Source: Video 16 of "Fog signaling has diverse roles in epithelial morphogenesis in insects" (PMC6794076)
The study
The authors knock down parts of the Fog signalling pathway by RNAi in embryos of the beetle Tribolium castaneum, film development live, and compare with other insects. In Drosophila, the secreted ligand Fog activates the receptor Mist, which acts through the G protein subunit Concertina (Cta) on myosin contractility and cell shape.

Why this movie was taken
It compares a wildtype embryo with embryos injected with double-stranded RNA against one of three pathway genes; the text links it to the higher dose used (3 µg/µL). Four panels, labelled: wildtype (top left), Tc-fog RNAi (top right), Tc-cta RNAi (bottom left), Tc-mist RNAi (bottom right). All transiently express GAP43-YFP, a cell membrane marker, shown in green. Each panel is an average intensity projection of one egg hemisphere from confocal imaging, anterior left and ventral down where this could be discerned. The printed clock runs from 0 to 860 min in the usable frames. No scale bar is given.

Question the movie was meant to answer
How does early development in embryos with each gene knocked down compare with wildtype over the same period?

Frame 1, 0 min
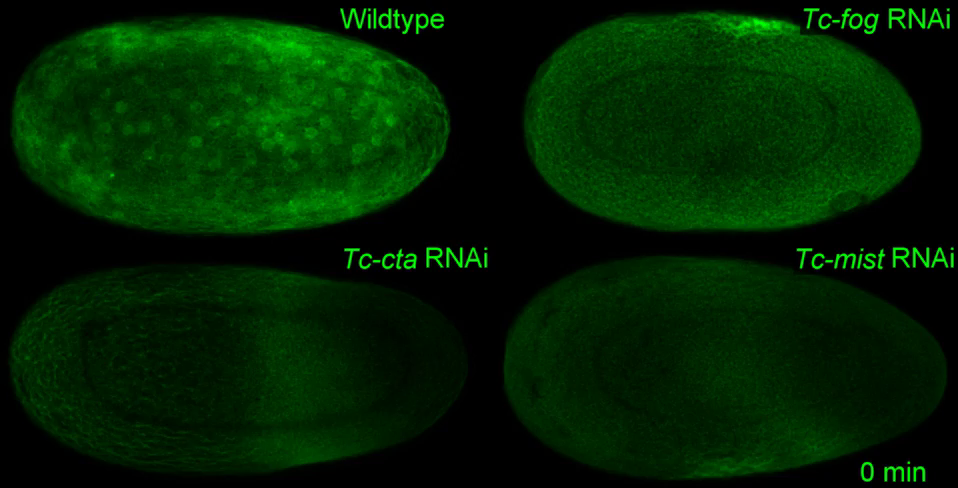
Each panel is a young *Tribolium* egg, in which nuclei normally divide without cytokinesis inside the yolk, travel with their cytoplasmic islands (energids) to the surface, and are then enclosed by membrane to form a one-layered blastoderm. In normal development, that epithelium splits into the thin, spreading serosa and the germ rudiment, which condenses, folds at its posterior and internalises mesoderm while the serosa closes over it. Cells must change shape by regulated actomyosin contraction, so removing the ligand (Fog), its receptor (Mist) or the G protein subunit (Cta) tests which of these steps need the pathway, including, at this high dose, blastoderm formation itself.

All four eggs appear to be at a pre-cellular stage, as GAP43-YFP outlines no cell mosaic in any of them. The wildtype egg shows scattered, well-separated rounded patches, probably energids at or near the surface. The three RNAi eggs show only fine granular or streaky cortical membrane with no distinct energids, so they may be slightly younger, or their weaker label may hide them. No defect can be assigned yet. Patchy brightness probably reflects uneven spread of the transiently expressed marker, so overall intensity should not be compared between eggs.

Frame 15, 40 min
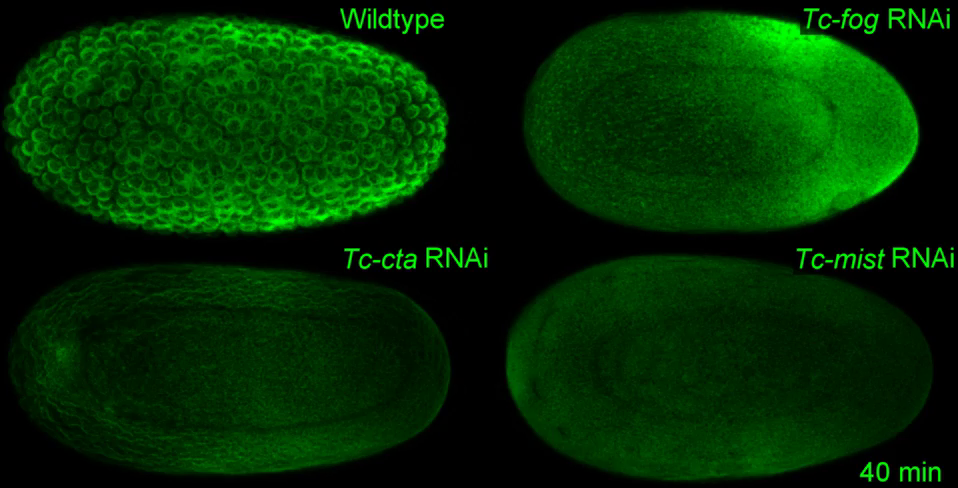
The wildtype egg has become a syncytial blastoderm whose energids are still dividing. By 20 min, GAP43-YFP outlined large membrane domes over the whole surface. By 40 min the domes are smaller, more crowded and roughly twice as numerous, as expected from a round of near-synchronous nuclear division. Their membranes still look like caps bulging over individual energids rather than a closed mosaic of cells, so cellularisation is probably still ahead.

None of the three RNAi eggs shows domes, only fine granules or streaks in the cortex. That cortex is active, however: in the *Tc-cta* egg short flecks lengthen into streaks while the posterior pole draws in and blunts, and the *Tc-mist* pole retracts slightly. Cell-cycle-linked cortical contraction and cytoplasmic flow could cause this. The *Tc-fog* egg brightens at its posterior, probably as marker accumulates or is redistributed.

These eggs may be younger, with energids still deep, or delayed or blocked; 40 min cannot yet separate these.

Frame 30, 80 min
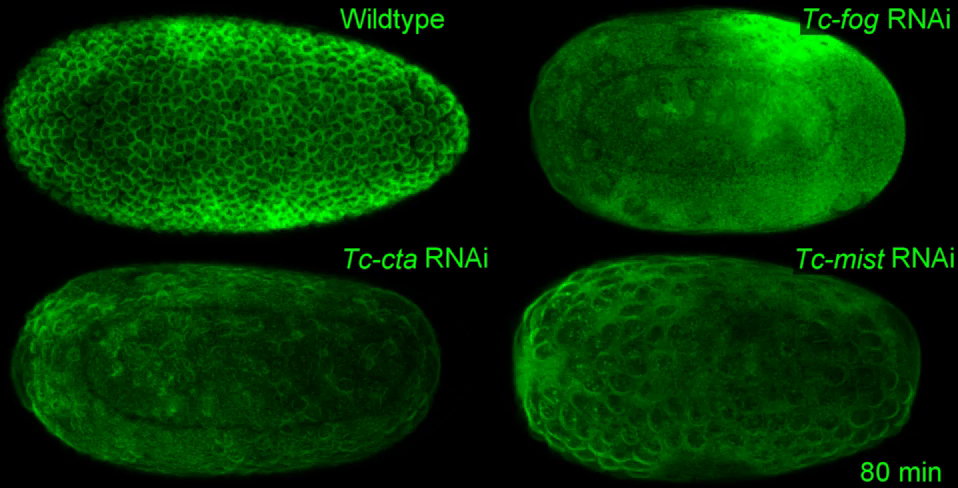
The wildtype syncytial blastoderm completes another round of energid division: its domes look nearly polygonal at 60 min, then are smaller and clearly more numerous by 80 min. Full cellularisation still cannot be confirmed from this surface view.

Energids are now reaching the surface in the knockdowns, arguing against a complete block in their migration. The *Tc-mist* egg changes most, from a nearly featureless cortex at 60 min to large membrane domes over most of its surface, much like wildtype at 20 min. This roughly 60 min lag fits a younger egg or a delay. *Tc-cta* shows scattered patches at 60 min, then uneven, curved membrane arcs. *Tc-fog* has only a few large rounded patches, mainly anterior and central.

The *Tc-fog* posterior membrane roughens into a fine network at 60 min, then smooths again as the pole blunts. *Tc-cta* streaks also fade. Such transience supports cell-cycle-linked cortical contraction, probably independent of Fog signalling. The uneven *Tc-cta* and *Tc-fog* patterns may reflect partial arrival rather than a defect.

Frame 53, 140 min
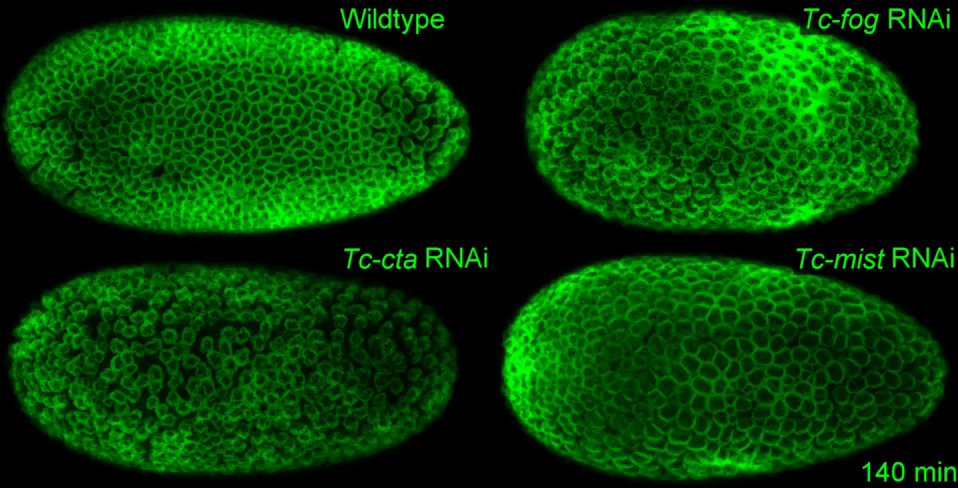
The wildtype egg pauses nuclear division and packs its surface units together. Its domes become closed outlines by 100 min, then change little in number and form a polygonal mosaic by 140 min, as expected when furrows rise between the nuclei. Dark gaps persist near both poles, where packing is looser. Furrow depth and basal closure cannot be seen.

The three RNAi eggs are still cycling. Domes cover the *Tc-fog* surface by 100 min, widen into large, touching polygons at 120, then give way to many smaller, crinkled caps at 140. *Tc-cta* follows the same sequence, ending as small, rounded, often paired caps with gaps between them. Both fit a nuclear division followed by re-formation of membrane around daughters. *Tc-mist* has apparently divided by 100 min; its domes then expand into polygons as its posterior extends.

Energid arrival and division therefore persist in all three knockdowns, and the earlier uneven patterns were probably partial arrival. The *Tc-cta* gaps may simply be post-mitotic rounding.

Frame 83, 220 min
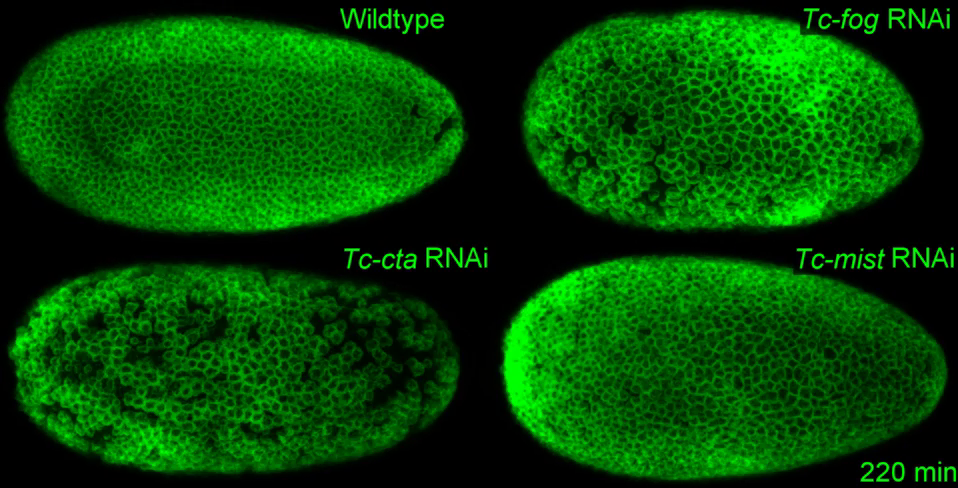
The wildtype egg divides once more and then settles into a uniform blastoderm: its surface units halve in area by 160 min, then keep their size and number to 220. The polar gaps mostly close, leaving a small cleft at the posterior.

*Tc-mist* runs through the same sequence 60 to 80 min later. It divides by 160 min, its caps round up and separate at 180, they seal into polygons at 200, and another division gives a dense, continuous mosaic by 220, much like wildtype at 160. Rounding with gaps can thus be a reversible phase, probably while furrows are still shallow and membrane is being added.

*Tc-fog* and *Tc-cta* expand into polygons by 180 min (*Tc-cta* incompletely, with posterior gaps), then divide by 200, reaching roughly the unit size wildtype had at 80 to 100. They now trail by about 100 to 120 min, further than *Tc-mist*. At 220, gaps remain anteriorly, ventrally and at the posterior pole in *Tc-fog*, and widely, especially near both ends, in *Tc-cta*. Weak lateral packing is possible, but *Tc-mist* closed similar gaps, so whether these persist will be the test.

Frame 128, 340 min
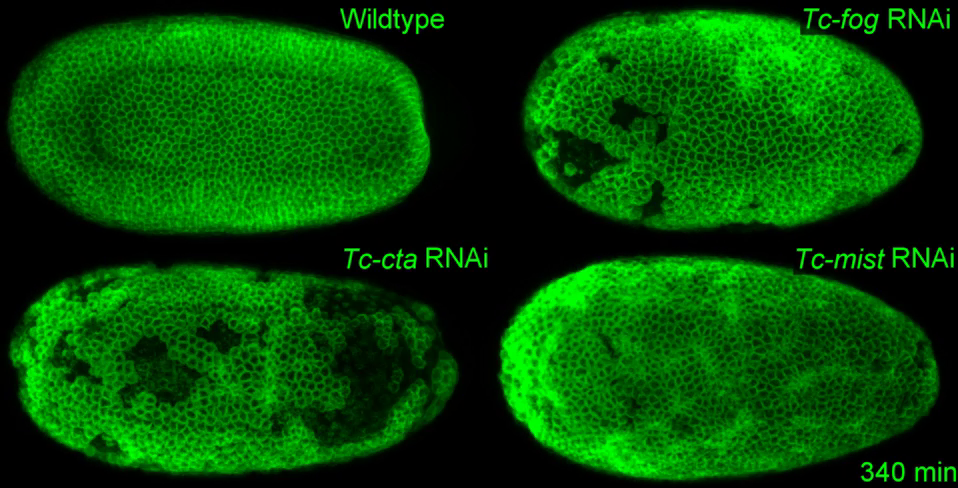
The wildtype blastoderm begins axis-wide morphogenesis. Its posterior cleft closes by 320 min, and the posterior pole draws in steadily, by about 8% of egg length from 220, flattens, and is slightly indented by 340. This is probably the onset of germ rudiment condensation and posterior folding, driven by contractile cell shape change, although its internal surface is not visible.

*Tc-fog* and *Tc-cta* settle the test set earlier: their gaps persist through another expansion to large polygons and a division around 280 to 320 min, so post-mitotic rounding alone cannot explain them. Wildtype made its comparable division by 160, so both now trail by about 140 min. Scattered gaps merge into fewer, larger holes, anterior in *Tc-fog*, central-anterior and posterior in *Tc-cta*, while remaining cells pack into coherent sheets. Rounded bodies lie within some holes, probably cells or energids displaced inward. Fog and Cta may thus help keep cells anchored and laterally sealed, but injection damage remains possible.

*Tc-mist* opens small gaps by 240 to 280 min, narrows most of them as its cells expand, then divides across the whole sheet by 320, cutting cell area by about 40%. Its pole barely retracts; its developmental lag prevents calling that a defect.

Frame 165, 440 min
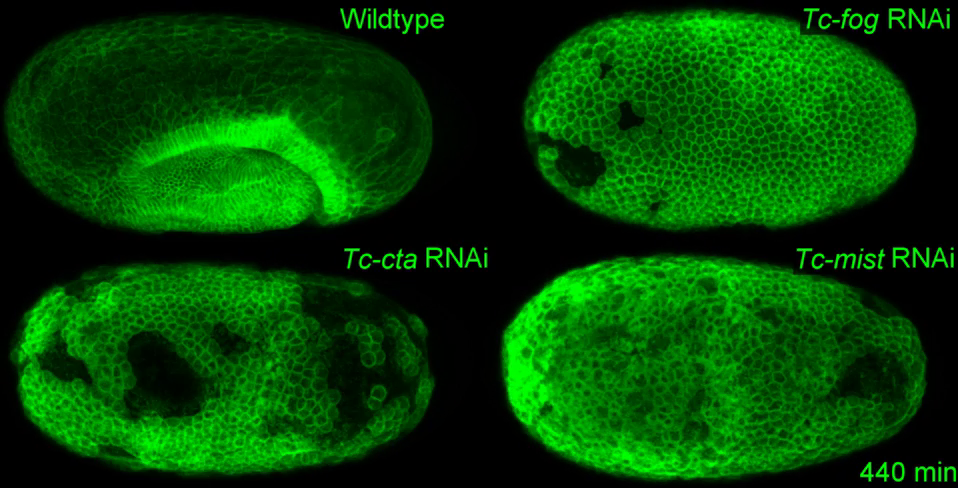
The wildtype blastoderm splits into its two tissues and gastrulates. Small and large cells intermingle at 360 min and the rudiment's cells are uniformly smaller by 380, probably after another division. The germ rudiment then condenses posteriorly and ventrally while anterior serosa cells widen, more than doubling their surface area by 440. At 420 the posterior folds into a deep cleft, and within 20 min large, thin serosa covers most of the egg, leaving the rudiment in a ventral window. The window's bright rim of elongated, packed cells is probably the folding serosa-amnion border. Contraction and bending of the rudiment likely combine with serosal flattening here.

No knockdown folds or visibly separates these tissues. *Tc-fog* stays a polygonal sheet with shrinking, smoother-edged gaps; the central-anterior *Tc-cta* hole enlarges and rounded cells stay isolated posteriorly. *Tc-mist* opens a posterior hole from 360 min, so its earlier gap closure did not last. Its remaining cells spread to nearly twice their surface area between 320 and 440 as dark gaps appear among them, so stretching may be compensating for lost cells. With its roughly 60 min lag, posterior indentation was already due, favouring a defect, while *Tc-fog* and *Tc-cta* may still be late.

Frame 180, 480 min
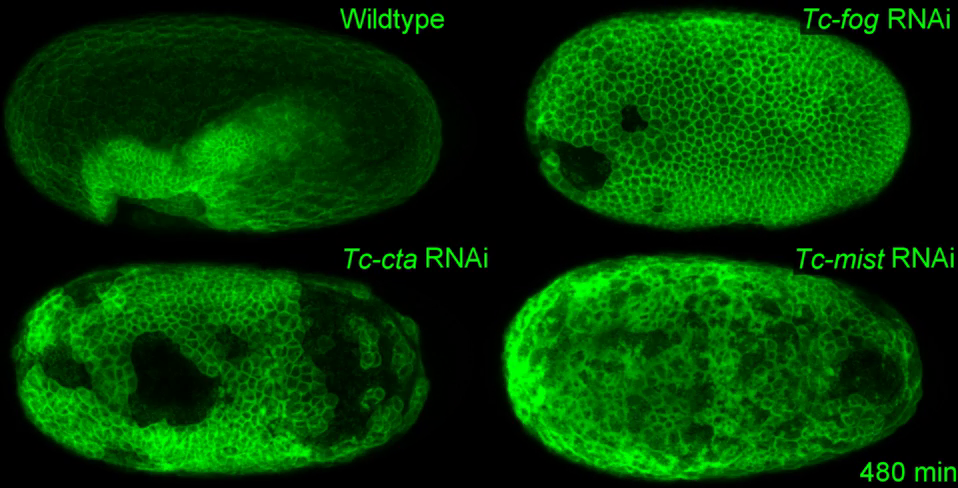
The wildtype serosa is closing over the germ rudiment, which sinks inward as its folds advance. The packed rim draws together around a shrinking ventral window, and by 480 min little of the rudiment is exposed. It has also pulled away from the ventral eggshell, leaving a cavity. The diffuse, dense tissue extending posterior-dorsally beneath the thin serosa is probably the folded posterior germ rudiment and amnion. Behind the window, serosal cells stretch lengthwise, suggesting tension, possibly from a contracting rim.

*Tc-fog* remains an unfolded sheet. Its smaller gaps narrow or close, the largest persists, and cells now look wider anteriorly than posteriorly, hinting at serosa-rudiment differentiation without folding. The *Tc-cta* central hole widens slightly, while posterior isolated cells dwindle and clump.

*Tc-mist* loses epithelial integrity: small holes spread and polygons become ragged strands, probably through cell detachment, inward loss or death. This weakens my earlier reading of its missing indentation as a specific folding defect, since a failing sheet could not fold normally.

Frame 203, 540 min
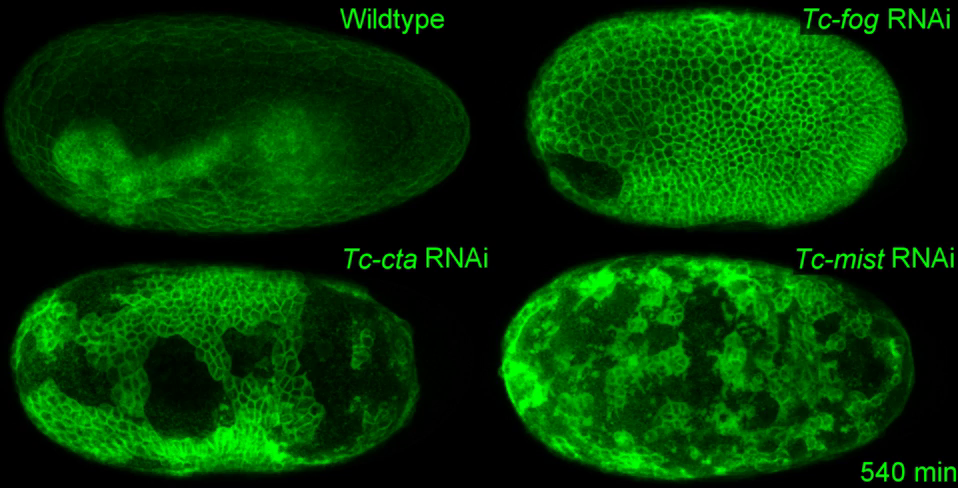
The wildtype serosa closes its ventral window and encloses the germ rudiment. The opening narrows to a slit by about 500 min and is gone by 540, leaving a dense knot of GAP43-YFP-labelled cells where the rim converged. In other *Tribolium* embryos an actomyosin cable under tension lines this rim and shrinks as it closes (PMC7645651), which fits. The rudiment now lies beneath the thin serosa, its rounded anterior end probably the future head. The ventral cavity disappears and the posterior pole extends backward, perhaps as tension relaxes.

*Tc-fog* narrows its small gap to a pinpoint by 520 min and seals it by 540, leaving elongated cells pointing toward one spot like a healed wound. This implies local contraction or rearrangement survives the knockdown, though the larger anterior-ventral hole persists. Posterior cells crowd while anterior ones begin to widen, strengthening the case for tissue differentiation and some condensation. The pole has drawn in by about 4% of egg length by 500, but it then protrudes slightly instead of indenting.

*Tc-cta* cells pack and elongate ventrally as holes widen around thinning strands, so condensation may be tearing a sheet that was already incomplete. Most of the *Tc-mist* sheet breaks into clumps.

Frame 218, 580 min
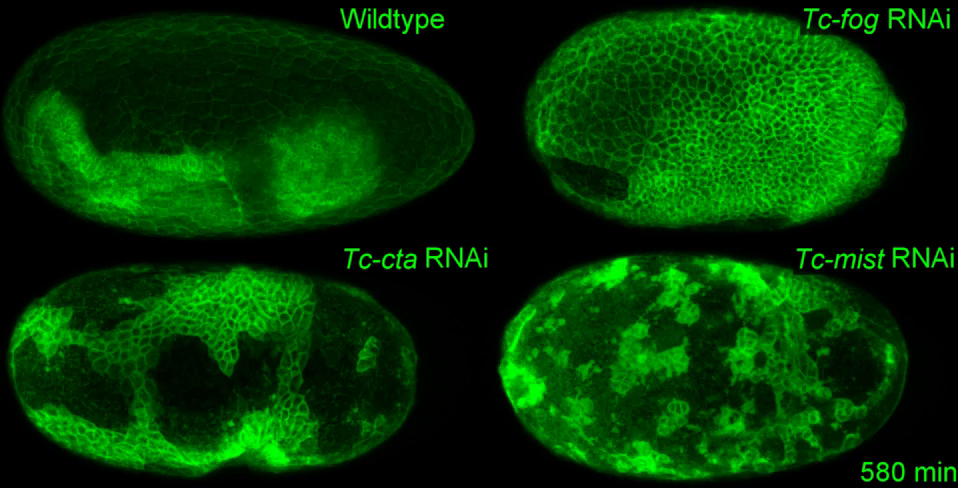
The wildtype germ rudiment reshapes beneath the closed serosa. Its anterior end rises into a thick, probably head-forming lobe, while the tissue behind straightens into a ventral band with a sharp dorsal edge. A separate dense, rounded mass lies posteriorly, perhaps the rudiment's posterior end seen through yolk; the thin line between them may be an amnion or fold edge.

*Tc-fog* posterior cells keep crowding while anterior cells widen, and the pole swells outward into a packed knob. Condensation without inward folding could push tissue outward here, supporting a folding defect rather than simple delay.

In *Tc-cta*, the strand between two holes parts by 560 min and its dorsal stump shortens, merging the holes. The packed ventral cells draw inward, notching the egg outline, so local contraction or bending survives this knockdown, supporting the tearing idea.

*Tc-mist* fragments thin and gather into compact clumps, but a posterior polygonal strip holds together, so adhesion survives locally.

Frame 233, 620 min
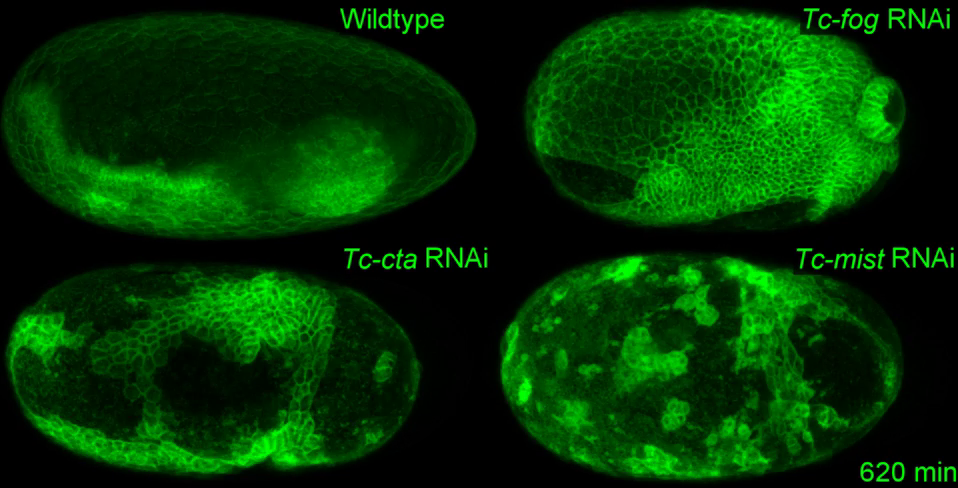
The *Tc-fog* embryo now pushes condensing tissue outward. Its posterior knob opens into a thick-walled cup with a hollow centre by 600 min, and by 620 a constriction sets it off from the sheet. Elongated, crowded cells form the neck, while the anterior, serosa-like cells stay wide. Contraction and crowding clearly survive, so this knockdown probably lacks the inward bias that normally folds the posterior. Squeezing by the surrounding tissue could produce the same shape.

In wildtype, the thin fold line disappears by 600 min and the posterior mass shifts backward and blurs, while the head lobe first narrows, then becomes shallower. The germ rudiment is probably still elongating and reorienting within the yolk beneath the serosa.

*Tc-cta* cells keep condensing dorsally: they elongate toward a common focus, and the stump shrinks. The ventral notch becomes shallower, so that bending was at least partly transient. *Tc-mist* fragments round up into clumps, and its posterior strip persists but becomes uneven, next to a hole that stays open.

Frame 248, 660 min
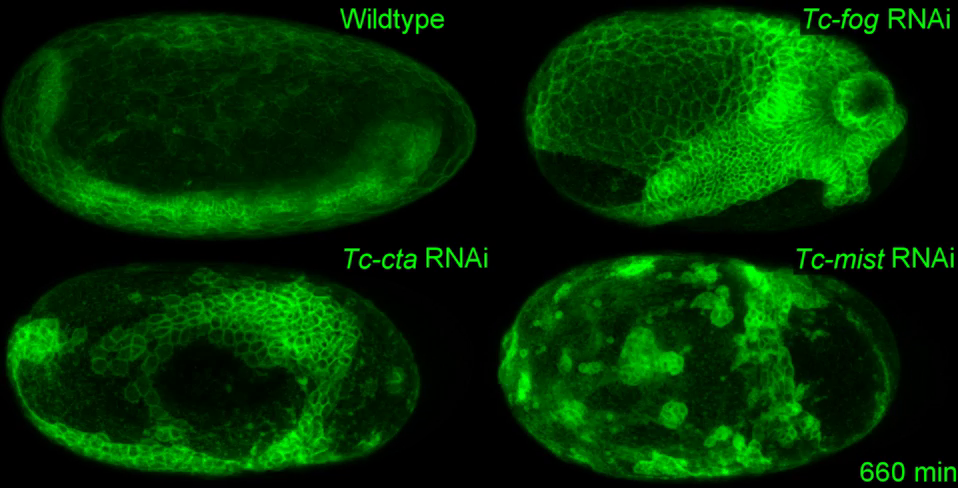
The wildtype germ rudiment elongates into a germband. Its posterior mass shifts toward the posterior pole and joins the head region through a continuous ventral band, which narrows as it lengthens and curves up at both ends. This confirms the mass as probably the rudiment's posterior end. Convergent extension by cell rearrangement is likely, although turning within the yolk could also thin the band in this view.

The *Tc-fog* embryo also condenses, but still outside the yolk. Its cup tilts toward the viewer, ringed by crowded cells stretched toward it, while the ventral edge pulls from the eggshell into a ragged lobe. The boundary with wide, serosa-like cells sharpens, so tissue identity and contraction persist without normal internalisation.

In *Tc-cta*, elongated dorsal cells become rounder, the stump merges into a smooth hole margin and the ventral notch vanishes, suggesting relaxing tension after tearing. The *Tc-mist* posterior strip compacts with frayed edges, while clumps stay rounded, showing no recovery of the sheet.

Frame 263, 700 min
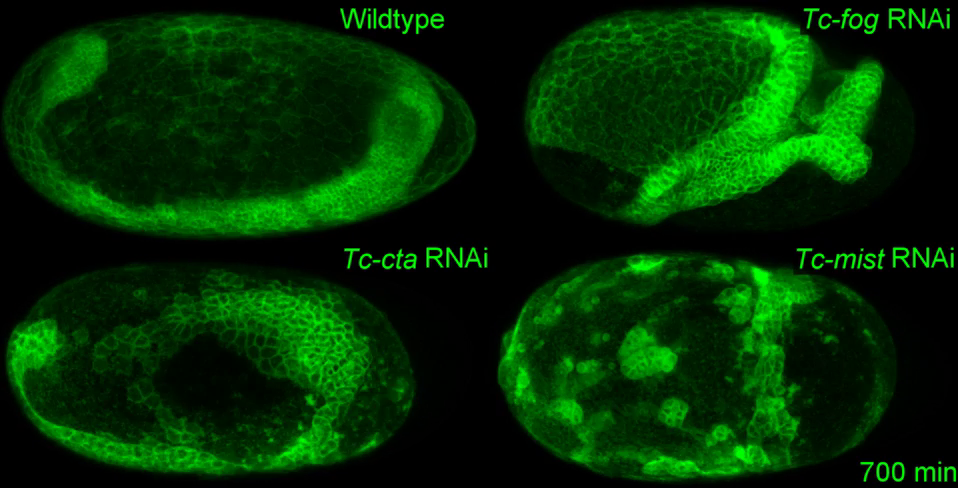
The *Tc-fog* embryo keeps constricting behind its everted germ rudiment. The cup still faces the viewer at 680 min, but its hollow becomes broader and dimmer, and by 700 it sinks behind the rest of the rudiment. By then the rudiment has bent into thick-walled lobes, joined to the sheet by a ventral band, and has pulled away from the posterior eggshell, while the border with the wide serosa-like cells has become a smooth, dense ridge. Serosal cells beside the ridge stretch toward it, so the border is probably contracting and folding as the wildtype window rim did. Here it would pinch tissue that stayed outside the yolk, suggesting that border contractility survives without normal internalisation. Buckling of the crowded sheet could contribute.

The wildtype germband continues extending beneath the serosa: both ends curl farther dorsally and the ventral band becomes denser and sharper-edged. Its broad posterior end has a paler centre, perhaps a fold seen face-on, and some of this change may be turning within the yolk.

*Tc-cta* still moves slowly: its dense dorsal sheet extends backward and ventrally, and the posterior strand linking it to the ventral cells shortens, but the hole stays open. The *Tc-mist* strip narrows and loses frayed edges, consistent with local compaction, but no sheet re-forms.

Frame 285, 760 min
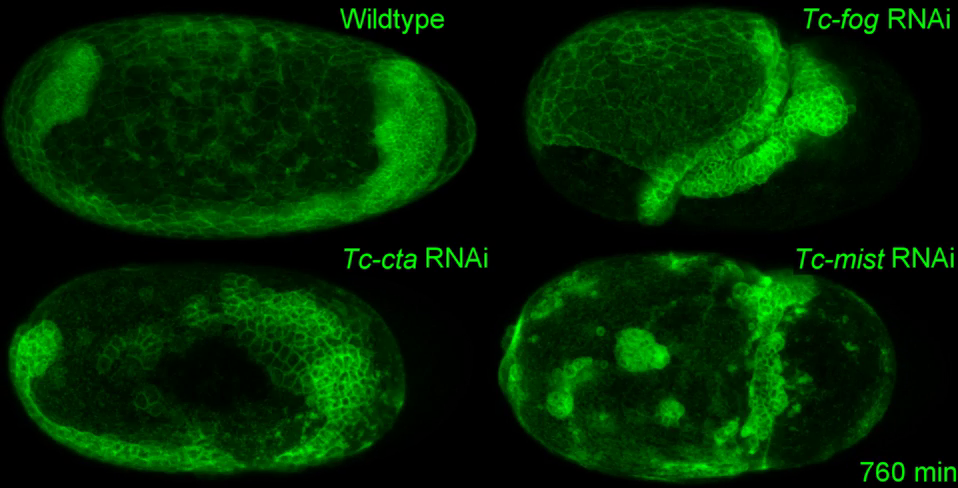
The *Tc-fog* embryo is folding at the border between serosa-like cells and everted germ rudiment. By 720 min a narrow groove separates the ridge from the rudiment, whose splayed lobes then shorten and draw toward it, forming a compact, rounded mass by 760. The ridge narrows and its ventral end bulges as a small knob, while neighbouring serosal cells look less stretched toward it. Continued border contraction, with relaxation of the adjacent sheet, could explain this. Compaction therefore continues, but the tissue stays outside the yolk.

The wildtype posterior germband loses its paler centre and spreads as a dense, sharp-edged plate. The ventral band broadens at 720 min, then thins again, favouring turning within the yolk for part of these changes; other *Tribolium* germbands rotate within the serosa at this stage (PMC6047830). Branched membranes between the ends become clearer, possibly at yolk cells.

*Tc-cta* continues to condense: posterior cells crowd together and its anterior clump rounds up, while dorsal and ventral connections thin or fray. *Tc-mist* fragments become fewer, smoother clumps and its strip narrows, probably through cohesion and cell loss.

